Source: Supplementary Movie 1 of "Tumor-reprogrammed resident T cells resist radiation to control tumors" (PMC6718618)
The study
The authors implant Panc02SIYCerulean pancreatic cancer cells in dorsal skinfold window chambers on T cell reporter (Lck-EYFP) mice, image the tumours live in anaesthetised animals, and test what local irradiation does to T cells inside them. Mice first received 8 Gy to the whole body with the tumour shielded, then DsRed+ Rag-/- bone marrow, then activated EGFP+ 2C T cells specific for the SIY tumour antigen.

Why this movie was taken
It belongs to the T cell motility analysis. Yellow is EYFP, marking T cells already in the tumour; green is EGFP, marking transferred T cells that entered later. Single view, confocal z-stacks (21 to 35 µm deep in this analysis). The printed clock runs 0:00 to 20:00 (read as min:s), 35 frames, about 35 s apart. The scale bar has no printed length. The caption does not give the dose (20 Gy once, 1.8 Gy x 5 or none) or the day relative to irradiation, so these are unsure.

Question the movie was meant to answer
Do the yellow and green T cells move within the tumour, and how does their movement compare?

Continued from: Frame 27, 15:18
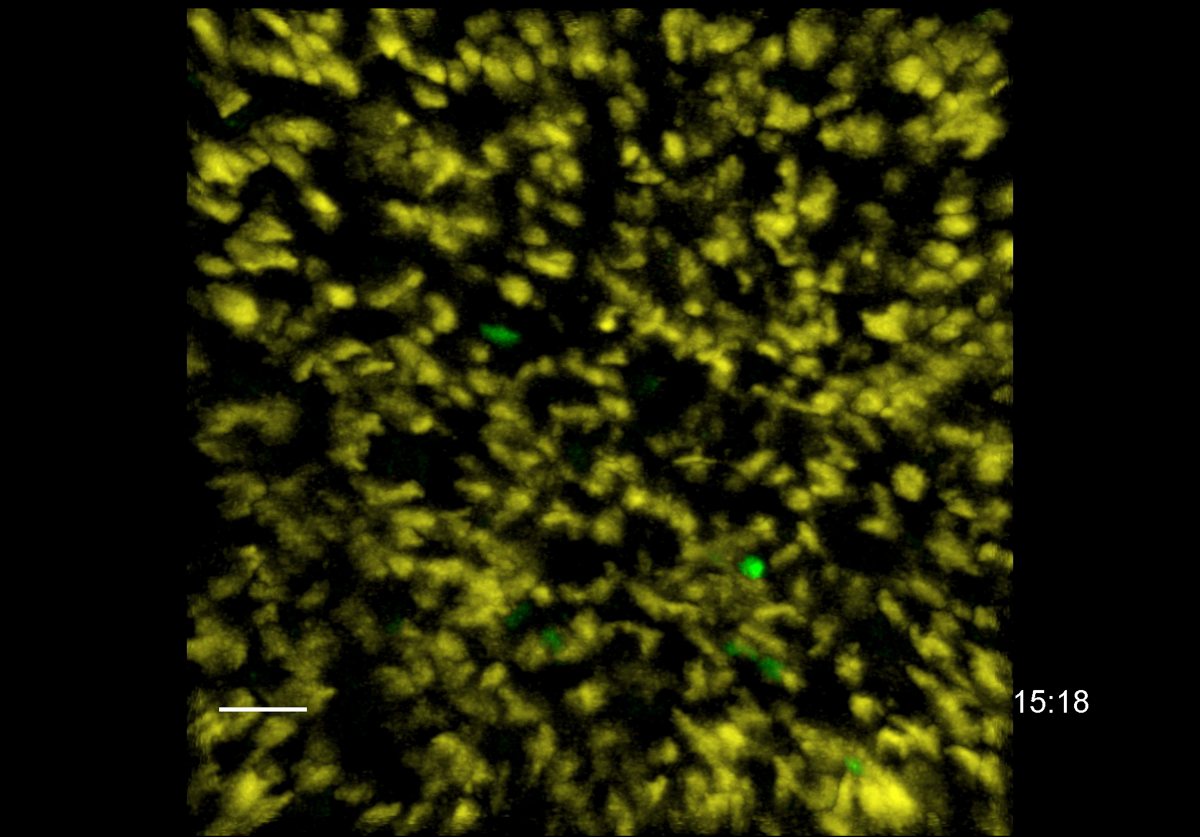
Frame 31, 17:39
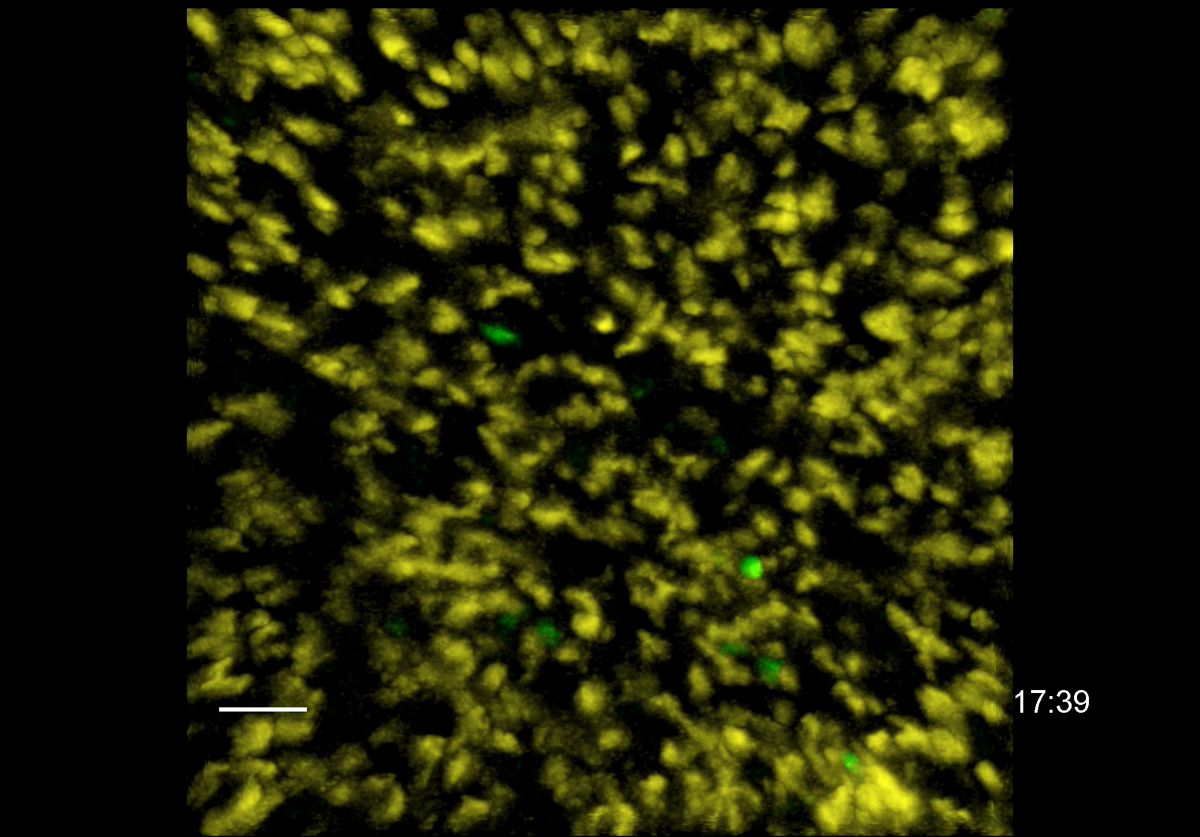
Residents of the lower-left tumour continue to pack and unpack rather than settle along an edge. The EYFP+ cells that lined the left side of the upper gap bend, break apart and thin out from 16:29 onward, so any boundary there held them only briefly. Just below, the dense strand loosens into a looped arrangement by 17:04, and space opens around the leftmost dim newcomer. These are probably individual crawling and repolarisation, though some cells may be leaving the imaged depth.

At the upper left, a rounded resident gives way to elongated bodies in a diagonal row. Most cells near that margin lie along the same diagonal throughout, probably stretched by the optics, so the row is not evidence for a guiding fibre or vessel. The compact resident beside the bright elongated newcomer also spreads into a flatter, curved form, yet that newcomer stays put, as does the other bright one. This contrast shows local motility around stationary EGFP+ cells.

The dim newcomers make only small shifts. The elongated one at lower left looks shorter and patchier, perhaps partly covered. The paired spots separate again, so their number remains unresolved.

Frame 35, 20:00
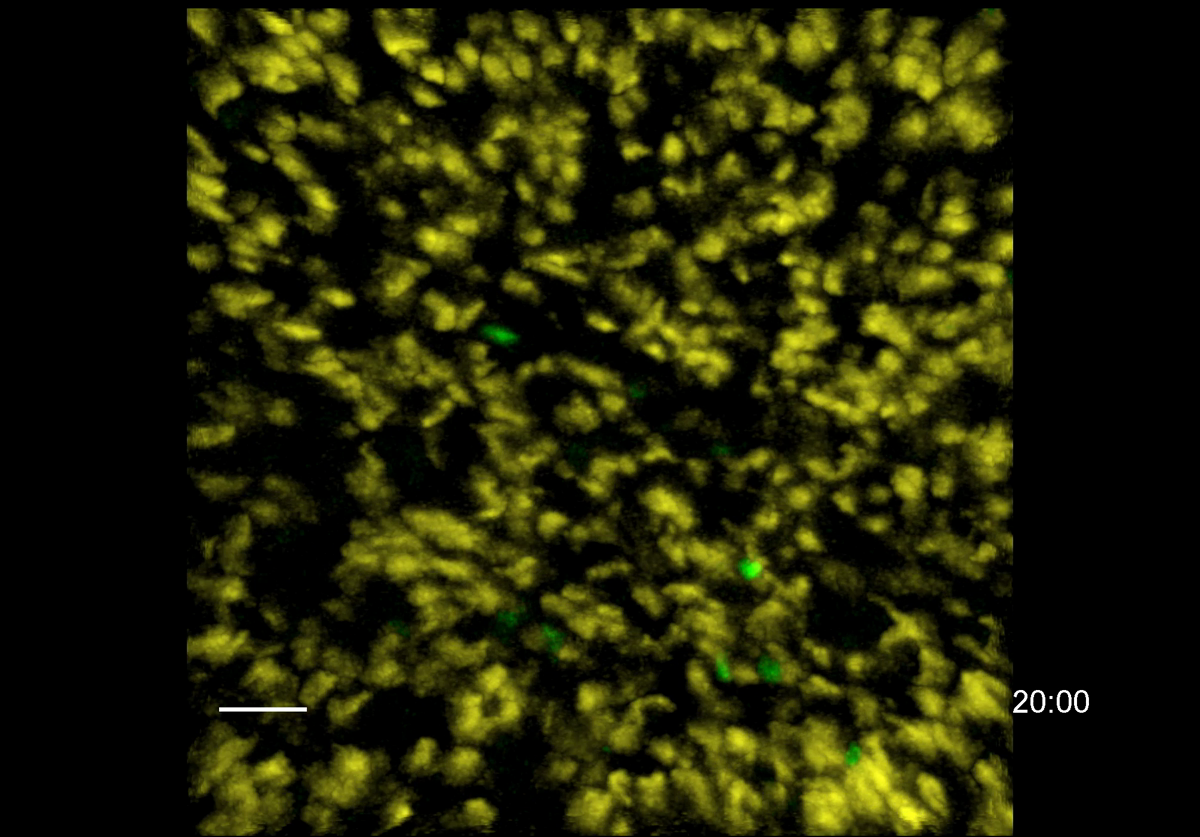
Residents of the lower-left tumour are still reorganising as the movie ends. Below the dense strand, EYFP+ cells gather from 18:14 and by 19:25 form a ring around a small dark centre, which persists at 20:00. They may be surrounding a cancer cell or small vessel, but neither is labelled and chance packing is possible. The strand itself resolves into slender bodies again. They lie about 20 degrees flatter than the row at 11:11, so they do not show that one fixed guide has been reused.

One of the paired dim newcomers changes most: between 17:39 and 20:00 the left EGFP+ spot shifts downward by about a quarter of a scale bar, turns upright and brightens, while its partner stays put. No resident covers the place it left, so it has probably crawled or repolarised, although thinning of EYFP signal at its new site helps it look brighter. This favours two cells. The two bright newcomers have moved less than a tenth of a scale bar in 20 minutes.

In this field, then, established T cells remain motile while the newcomers are mostly stationary. With so few newcomers and the dose and day unknown, the difference cannot be assigned to radiation or to antigen engagement.

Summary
T cells crawl by extending an actin-rich front and contracting the rear; matrix, chemokines and antigen contact set their speed. In this tumour, EYFP+ residents crowd the tissue and the EGFP+ 2C newcomers are few at 0:00. By 2:57 residents change shape and trade places in the lower tumour, while many upper ones hold position. At the upper left, one bright resident crawls over a stationary oval neighbour, leaves it by 5:18 and has gone more than one scale-bar length by 7:39, when a second cell parts from it. Lower-left residents line up side by side around 11:11, lose that order by 13:32 and regroup around openings at 15:18; a ring has formed there by 20:00. These changes are probably mostly individual crawling, with some tissue flexing and passage between depths. The two bright newcomers stay within a tenth of a scale bar throughout. Dim newcomers mostly stay put, fading and reappearing as residents pass; one of a pair joins its partner briefly at 10:36 and shifts and turns between 17:39 and 20:00.

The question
The movie answers partly. Residents do move: one can be followed for over a scale-bar length by 7:39, and the lower-left EYFP+ cells repeatedly rearrange, while the bright newcomers among them keep their places, arguing against whole-field drift. Newcomers are mostly stationary in the same frames, with small shape changes and two probable short movements in the dim pair. Residents therefore look more motile here. Average speeds cannot be compared, because most packed residents are hard to follow individually, several dim newcomers are intermittently covered, and few newcomers are present. With one field and an unknown dose and day, the movie cannot show whether radiation causes the difference.

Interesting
First, resident motility is patchy: the lower left reorganises faster than the upper right from start to end. Local chemokine, matrix or antigen could set this. I am fairly sure of the pattern but not the cause, since flexing may contribute. Tracking cells in 3D against vessel and Cerulean landmarks would test it.

Second, lower-left residents align along a diagonal for only a minute or two around 11:11, without advancing together, and the order at 20:00 lies about 20 degrees away. Brief crowding or shear fits this at least as well as a fixed fibre. Collagen guides T cells in some human tumours (PMC4600956), but aligned collagen did not steer them in a pancreatic cancer study (PMC8344977). Cells near the margins are also stretched outward, probably by the optics, so shape alone is weak evidence. Second-harmonic imaging of collagen, then local collagenase, would test it.

Third, one bright newcomer stays elongated yet stationary for 20 minutes and dims by about a quarter with no resident over it. It could be held by antigen, as transferred T cells paused more when their antigen was present in a related Panc02 window-chamber study (PMC9913970), or be confined in a vessel or matrix, unhealthy, or sinking from view. I am sure it stays but not why. Calcium reporters, vessel dye, a viability marker and SIY-negative tumours would separate these.

